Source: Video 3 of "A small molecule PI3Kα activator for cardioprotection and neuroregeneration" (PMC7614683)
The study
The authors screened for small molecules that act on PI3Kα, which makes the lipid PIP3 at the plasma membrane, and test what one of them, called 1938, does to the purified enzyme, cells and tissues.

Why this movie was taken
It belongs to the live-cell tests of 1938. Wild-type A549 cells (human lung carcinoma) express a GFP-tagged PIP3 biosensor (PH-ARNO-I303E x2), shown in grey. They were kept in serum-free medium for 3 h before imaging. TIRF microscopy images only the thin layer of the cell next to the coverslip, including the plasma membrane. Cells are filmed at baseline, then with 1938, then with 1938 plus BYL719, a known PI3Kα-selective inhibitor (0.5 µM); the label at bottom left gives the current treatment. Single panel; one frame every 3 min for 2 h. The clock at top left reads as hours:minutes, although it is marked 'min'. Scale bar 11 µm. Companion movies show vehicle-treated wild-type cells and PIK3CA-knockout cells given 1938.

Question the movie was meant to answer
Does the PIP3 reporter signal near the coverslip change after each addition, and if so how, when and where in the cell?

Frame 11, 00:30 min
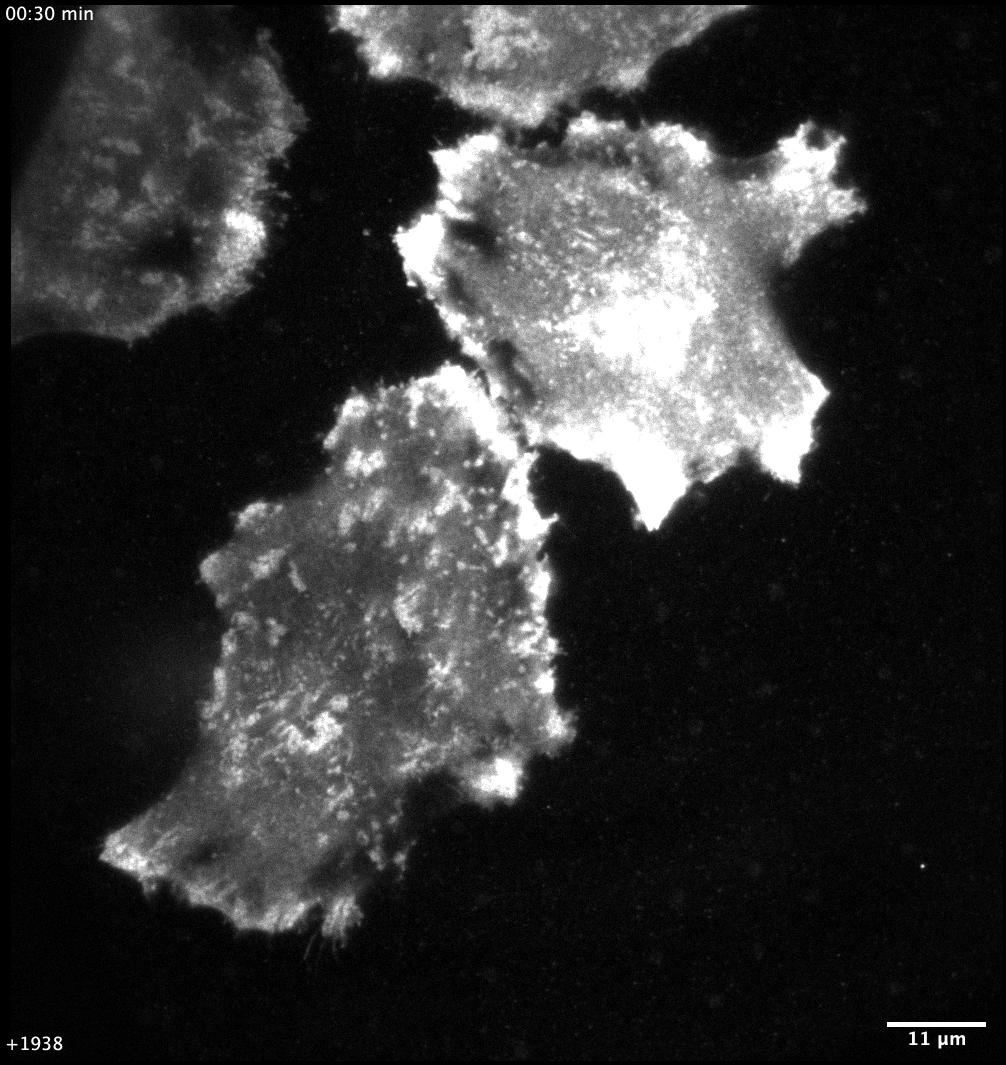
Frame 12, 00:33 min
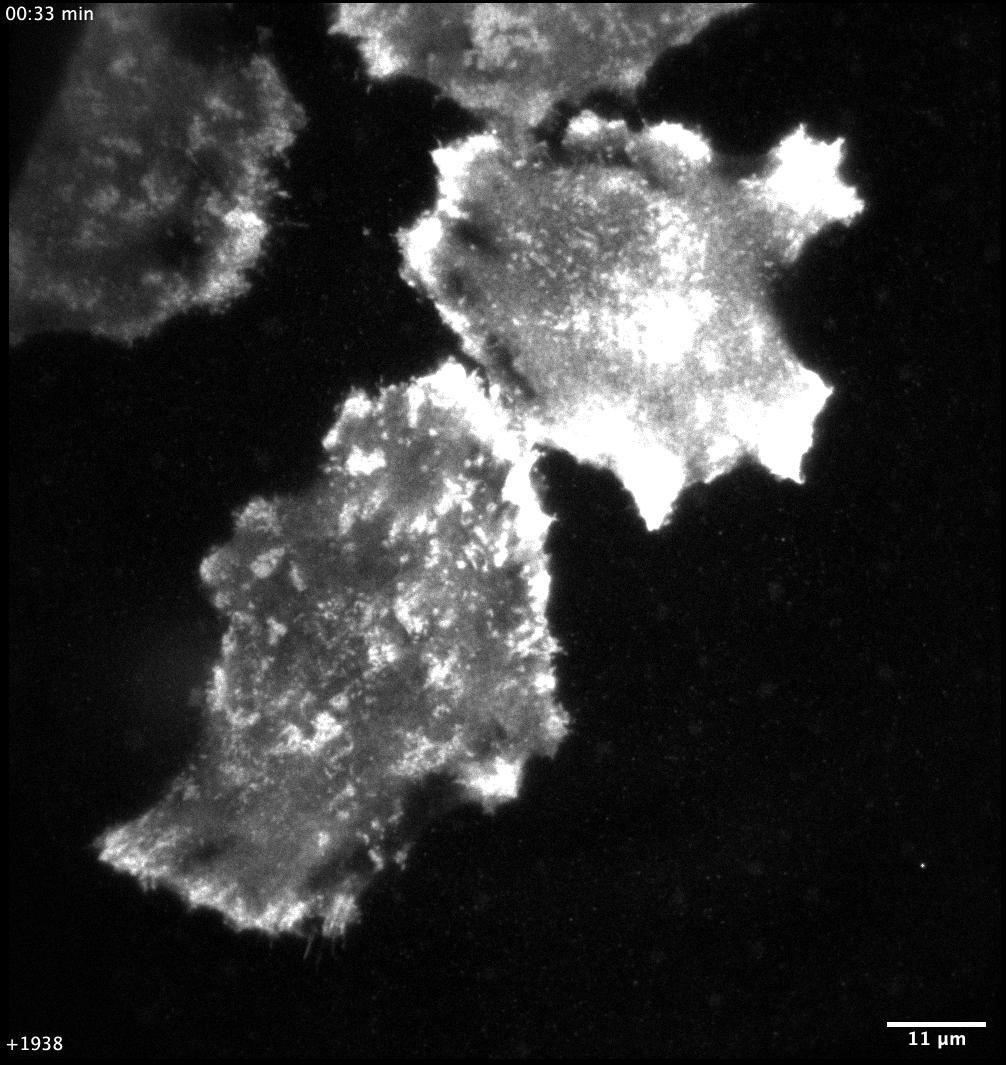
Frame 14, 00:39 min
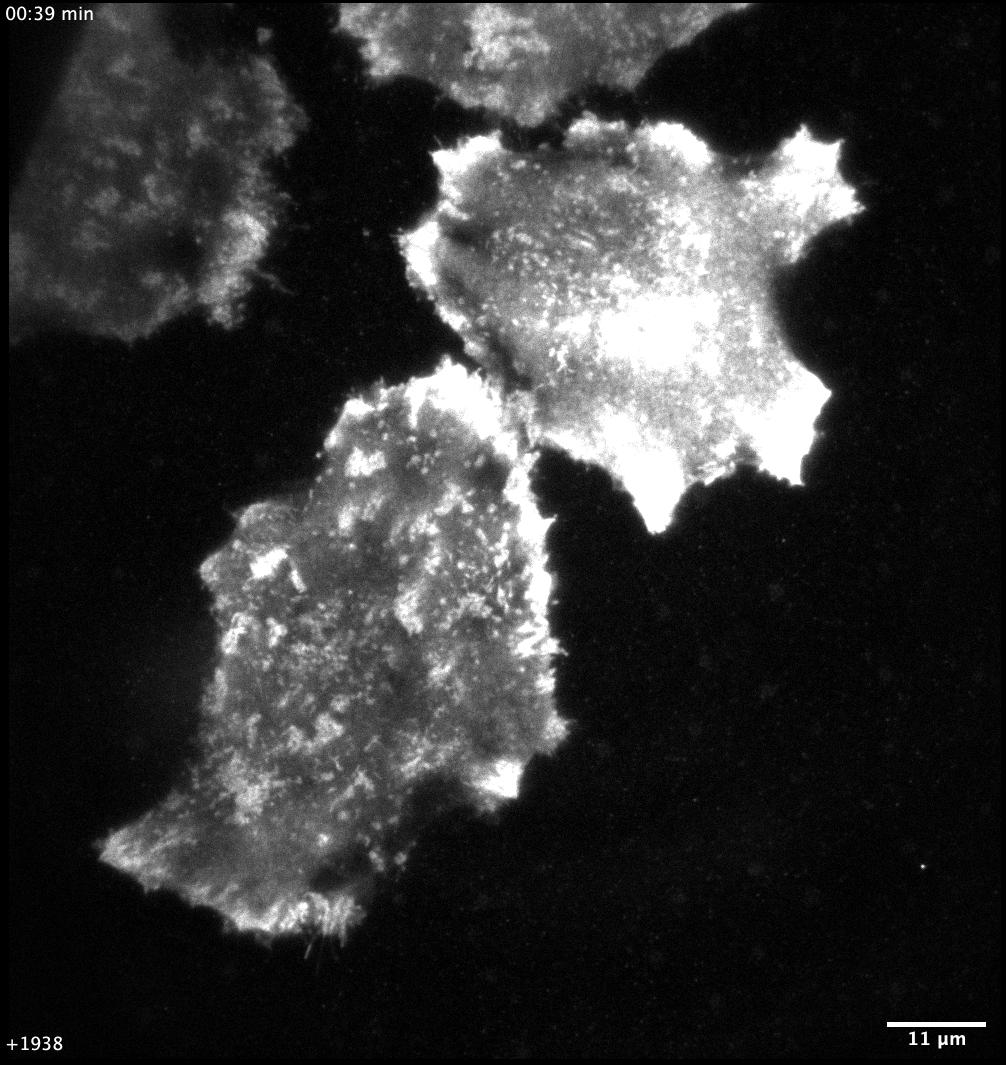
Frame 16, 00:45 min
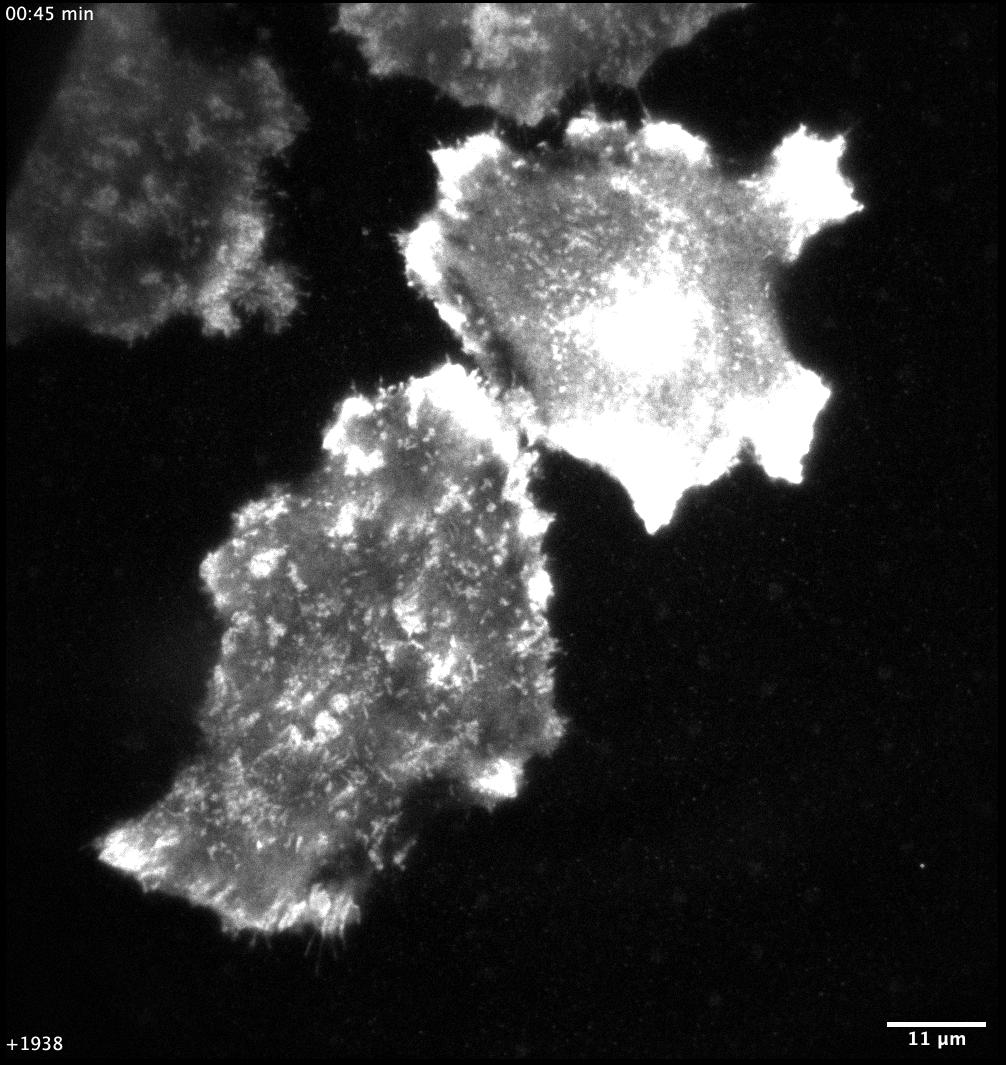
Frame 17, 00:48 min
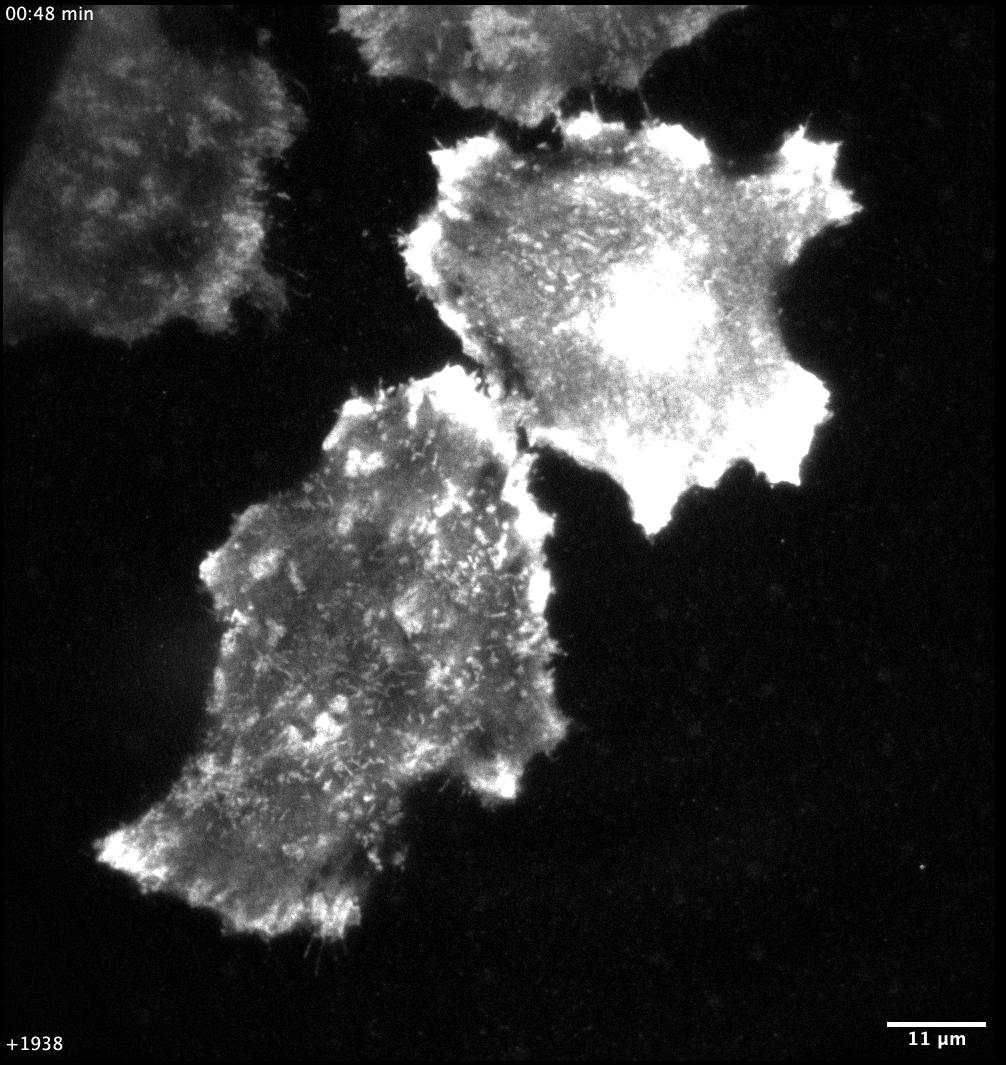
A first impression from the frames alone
A fixed central hot spot over a parallel streak array repeatedly fills and empties of PIP3 reporter. Seen: an ordered row of short streaks exists at baseline. With 1938 a saturated patch forms over it, shrinks by 00:33, enlarges to 00:45, falls to bare streaks by 01:00, refills by 01:12, fades by 01:18 and swings within single 3-min intervals at 01:21 to 01:27. With BYL719 it collapses to the streaks and does not refill. Known: PIP3 is usually discussed at leading edges, so a recurrent central ventral site is less expected. Inference: the streaks may be adhesions, folds or clathrin-rich lattices that concentrate PI3Kα, PIP2 or reporter, with delayed feedback driving the swings. Saturation hides the true amplitude.

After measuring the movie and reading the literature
Drug-made lipid patch under cell flickers, never empties
When a drug switches on the enzyme PI3Kα, the reporter for its lipid product rises under one lung cancer cell, somewhat more in a broad central patch, and it flickers unevenly for an hour without the patch emptying; similar flicker is seen under all four drug-treated normal cells in view but none of four control cells.

PI3Kα makes PIP3 on the inner face of the plasma membrane. When 1938 is added, the angular cell's reporter jumps at its edges and over a broad region beside a dim oval zone, probably the nucleus. The first reader saw a fixed hot spot over a row of streaks that fills and empties.

What cannot be tested comes first. There is one such patch in one cell, no membrane-only or adhesion marker, no unsaturated data and no second wild-type field with 1938. The fully visible neighbour has no central patch.

The streaks do exist before drug, the bright region forms over them in the first 1938 frame, and BYL719 removes it within one frame. The emptying is not real. The core stays 1.45-1.81 times baseline in all 20 drug frames. Up to 69% of the patch is clipped to white, so a modest drop uncovers the streaks and looks like draining. The difference images show a patch that persists while changing shape and wandering. The fall from 00:45 to 01:00 is mainly cell-wide, and several of the paper's single-cell traces also peak near 45 min.

Something local remains. Relative to the rest of the cell, pixels between the streaks move from 1.05 to 1.25 between 01:06 and 01:09, and from 1.35 to 1.17 between 01:21 and 01:24. The overall scatter of this ratio is only 1.5 times baseline, and other windows under the cell vary as much or more.

The flicker is therefore not special to the patch. Small-block fluctuation rises with 1938 in 4 of 4 wild-type cells in this field, for example 3.9 to about 8% in the angular cell, and falls with BYL719. In 2 vehicle and 2 knockout cells it stays at baseline, and an artificial 1-px jitter does not reproduce it. Two of the four wild-type cells flicker without a mean gain in their interior, so moving or height-changing membrane may contribute.

The streak hypothesis fares badly: in the least clipped frames, streak tops and gaps gain about the same fold and lose it together. The streaks look like more, or closer, membrane; adhesion, fold or lattice cannot be told apart.

The paper reports the rise, reversal and knockout result, and its ratio image of this field shows the brighter centre without comment. It measures whole cells. Shifting, PI3K-linked basal activity is known in other human cells. I read this as patchy basal PIP3 under sustained activation, exaggerated by clipping and sampled too slowly for any rhythm.

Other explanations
1) Display clipping of one smooth decline. For: up to 69% of patch pixels clipped, slow overall fall. Against: low-percentile and ratio measures still swing, and little-clipped blocks flicker. About 8% as sole cause.
2) Local membrane-height or thickness changes, or moving membrane, following PI3Kα activation (TIRF is height-sensitive). For: streak and gap scale together; two cells flicker without interior mean gain; no membrane marker. Against: streak pattern returns unchanged; dim-zone sharpness steady (0.0166-0.0191). Not excluded, about 15%.
3) Focus, laser or drift. For: drift of up to 5 px during 1938, corrected; a 2 px residual shift in a few frames. Against: empty background 7.7-8.9; patch and lower-cell fluctuations hardly correlate (-0.07 to 0.28); jitter control negative. Under 3%.
4) Special adhesions or clathrin lattices concentrating PI3Kα, with delayed feedback. For: streak row under the patch. Against: equal fold in streaks and gaps; patch extends beyond streaks; no period. About 4%.

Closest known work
Nearest: PMC12217304 (passages opened). MCF-10A M3 epithelial cells have dynamic waves on the basal surface; it says EGF/insulin raise Ras/PI3K and wave activity, and a PI3K inhibitor sharply reduces waves. Same: PI3K-linked changing activity on the basal surface of human epithelial cells. Different: actin and glycolytic enzymes travelling, growth-factor stimulation. Left as new: a PIP3 reporter flickering under direct PI3Kα activation in A549, with no travel resolved.
PMC7614683 (opened): same cells, whole-cell kinetics and one ratio image; no local time course.
PMC3206032 (passages): ventral F-actin/integrin waves in U2OS and other cells by TIRF, reduced by LY294002; different markers, moving fronts.
PMC3737352 (passages): induced PI3K in neurons gives more PIP3 reporter in central than peripheral growth cone, linked to endocytosis; slow build-up, different cell.
PMC12444860 (passages): PH-Akt reporter bursts on neutrophil phagosomes; different membrane, PI3Kγ.
PMC8479871 (passages): Dictyostelium PIP3 waves pinned by membrane curvature.

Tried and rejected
Saturated area and mean rejected as amplitude because of clipping; replaced by low percentiles, inter-streak pixels and ratio to the rest of the cell. Rhythm: lag-1 correlation near zero in blocks (median 0.08; patch blocks 0.0), although the patch 10th percentile gives 0.47, which is partly slow trend; no period claimed. Patch more variable than elsewhere: no. Streaks gain more than gaps: no. Focus, lamp, drift: background, sharpness, neighbour and jitter control do not explain it. My earlier pooled figure of 9.4% was replaced by per-cell values.

